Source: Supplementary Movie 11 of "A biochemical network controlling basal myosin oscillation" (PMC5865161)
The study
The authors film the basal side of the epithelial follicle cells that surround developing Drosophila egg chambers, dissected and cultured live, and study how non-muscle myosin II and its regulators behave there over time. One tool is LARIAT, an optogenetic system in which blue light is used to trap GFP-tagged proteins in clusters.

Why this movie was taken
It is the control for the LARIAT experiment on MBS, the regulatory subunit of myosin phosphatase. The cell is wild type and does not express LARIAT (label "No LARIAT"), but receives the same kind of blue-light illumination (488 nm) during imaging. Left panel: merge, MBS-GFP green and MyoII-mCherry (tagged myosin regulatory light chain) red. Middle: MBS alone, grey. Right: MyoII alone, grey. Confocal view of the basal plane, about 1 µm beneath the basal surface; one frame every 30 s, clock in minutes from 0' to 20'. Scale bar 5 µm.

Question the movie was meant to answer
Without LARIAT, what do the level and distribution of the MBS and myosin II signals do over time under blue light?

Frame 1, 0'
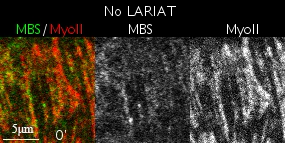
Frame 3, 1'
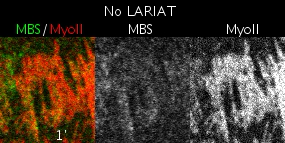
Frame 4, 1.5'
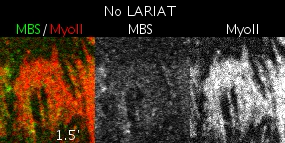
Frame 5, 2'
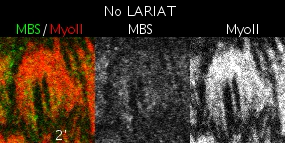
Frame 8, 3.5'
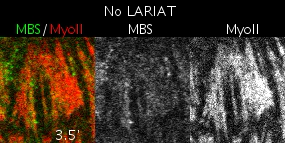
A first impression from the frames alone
MBS sits in lines and beads on bundles during myosin troughs and becomes diffuse during myosin surges. Frames show: MBS lines the slit-side bundle at 0' and mostly loses that line by 1' as myosin fills the sheet. Among the neighbour's bundles, MBS forms a streak at 3' that breaks into beads by 3.5'-4.5' and persists as puncta to about 6.5', while myosin is low there. It is smooth at 8'-8.5' during the surge. Two foci return at 10.5'-11' in the next trough and weaken during the 12' surge. Streaks near the gap return at 15'-16'. The 18.5'-19' sheet streaks, which the notes counted against this idea, lie in the low interior where bundles are still separate, so they may fit a local version of the rule. Inference: the phosphatase subunit may exchange between a bundle-bound and a diffuse pool with pulse phase, so its location would change more than its amount. The background describes no such exchange. A small periodic focus change could mimic it, since contraction may move the basal surface.

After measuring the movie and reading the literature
Phosphatase subunit looks grainier when local myosin is low
In two films of fly follicle cells, a subunit of the enzyme that switches myosin off looked grainier in three of four pulsing areas when nearby myosin was low, probably in large part because the subunit lies where the myosin lies.

The decisive tests cannot be run here: there is one focal plane, no membrane or matrix marker, and no way to separate bound from free MBS. What follows is a pattern of texture; its cause is untested.

Follicle cells carry parallel actomyosin bundles on their basal side, and myosin on them pulses. The first reader proposed that MBS, the targeting subunit of myosin phosphatase, lines and beads the bundles in myosin troughs and turns diffuse in surges.

Seen: MBS granularity was higher in troughs than adjacent peaks in the neighbour (6/6 pairs), the sheet core (6/6) and the main cell of Movie 3 (4/4), but only 4/8 in the slit-side bundle. That is three of four pulsing regions in two movies. In the neighbour rho is -0.71 with mean MBS flat, though moving the region's edges gives -0.23 to -0.71. Simulated noise does not produce it. The slit line returns at 3.5-5 min with local myosin high. Across tiles the effect is small (-0.16), and MBS level rises with myosin in 24/25 tiles, so amount changes as well as place. Movie 3 is not significant by shift test (p 0.08).

The likeliest reading is inheritance: myosin itself loses fine contrast as it fills the sheet, and fine MBS stays proportional to fine myosin through the cycle. With myosin contrast held fixed, the relation shrinks to between -0.33 and +0.24. Against this, MBS structure not predicted by myosin is also higher in troughs in 6/6, 5/6 and 4/4 pairs, but 3/8 in the slit bundle, and it is significant in one region only. Exchange with a diffuse pool therefore stays open, without being shown.

A field-wide focus rhythm is disfavoured because regions mostly follow their own myosin, and Rho1-GFP texture elsewhere does not follow myosin; but neighbour and core granularity share some variation (+0.44), and local height change in contracting cells is not excluded.

The paper reports constant total MBS with periodic redistribution to the myosin-rich pool, and plots MBS cluster area in this very movie as flat. A 2016 paper described Flw dotted along these bundles. What remains new is modest: a local, trough-phase graininess of MBS, in few regions and mostly explicable by where myosin is.

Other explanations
(a) Phase-gated exchange between bundle-bound and diffuse MBS, about 20%. For: residual counts 6/6, 5/6, 4/4; flat mean in the neighbour. Against: residual 3/8 in the slit bundle and significant in only one region; constant MBS-on-myosin slope; MBS level rises with myosin in 24/25 tiles; slit line present with high local myosin at 3.5-5 min.

(b) Focus or basal-surface movement, about 17% as main cause. A purely field-wide shift is disfavoured: neighbour granularity follows its own myosin (-0.71) more than core (-0.11) or left (+0.05), and core its own (-0.54) more than neighbour's (-0.26). Against me: some shared component exists (neighbour-core granularity +0.44, neighbour-slit +0.31), and a few off-diagonal values are sizeable (core with left myosin +0.53, slit with core +0.38). Rho1-GFP texture does not follow myosin, but that is a weak control (diffuse signal, another cell, 1-min interval). Local height change of each contracting cell is NOT excluded.

(c) Noise, display or bleaching, about 3%. Simulated noise gives no phase relation and granularity 0.42 against 2-4. A slow loss of structure is present and was detrended.

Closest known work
Nearest, opened: PMC5865161 (source): constant total MBS with periodic redistribution to myosin-rich medial pool, about 1 min lag. Same: MBS location cycles with myosin. Different: it describes local enrichment after myosin rises, not finer texture when myosin is low. Opened by search words: PMC4759631, Flw-YFP along stage 9 F-actin and myosin bundles 'in a dotted pattern' (PCC about 0.6). Same: dotted phosphatase on the same bundles. Different: catalytic subunit, by stage, no pulse-phase analysis in the passages read. Abstract only, not opened: PMC4596477 (MRIP scaffold brings MYPT1 to actomyosin), PMC6635457. Five searches gave no phase-dependent beading. Left as new: only that MBS texture is grainier in local troughs, in 3 of 4 pulsing regions.

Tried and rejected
Coefficient of variation of MBS: set aside, falls with brightness from shot noise alone. Whole-panel bead area by threshold: only -0.19 to -0.29 with mean myosin, dominated by slow decline, in line with the paper's flat curve. Field-wide focus as sole cause: disfavoured, not fully removed. Full inheritance from myosin: not supported for the neighbour residual. The first reader's rule for the slit-side bundle: rejected (4/8). ROIs were fixed, not drift-corrected.

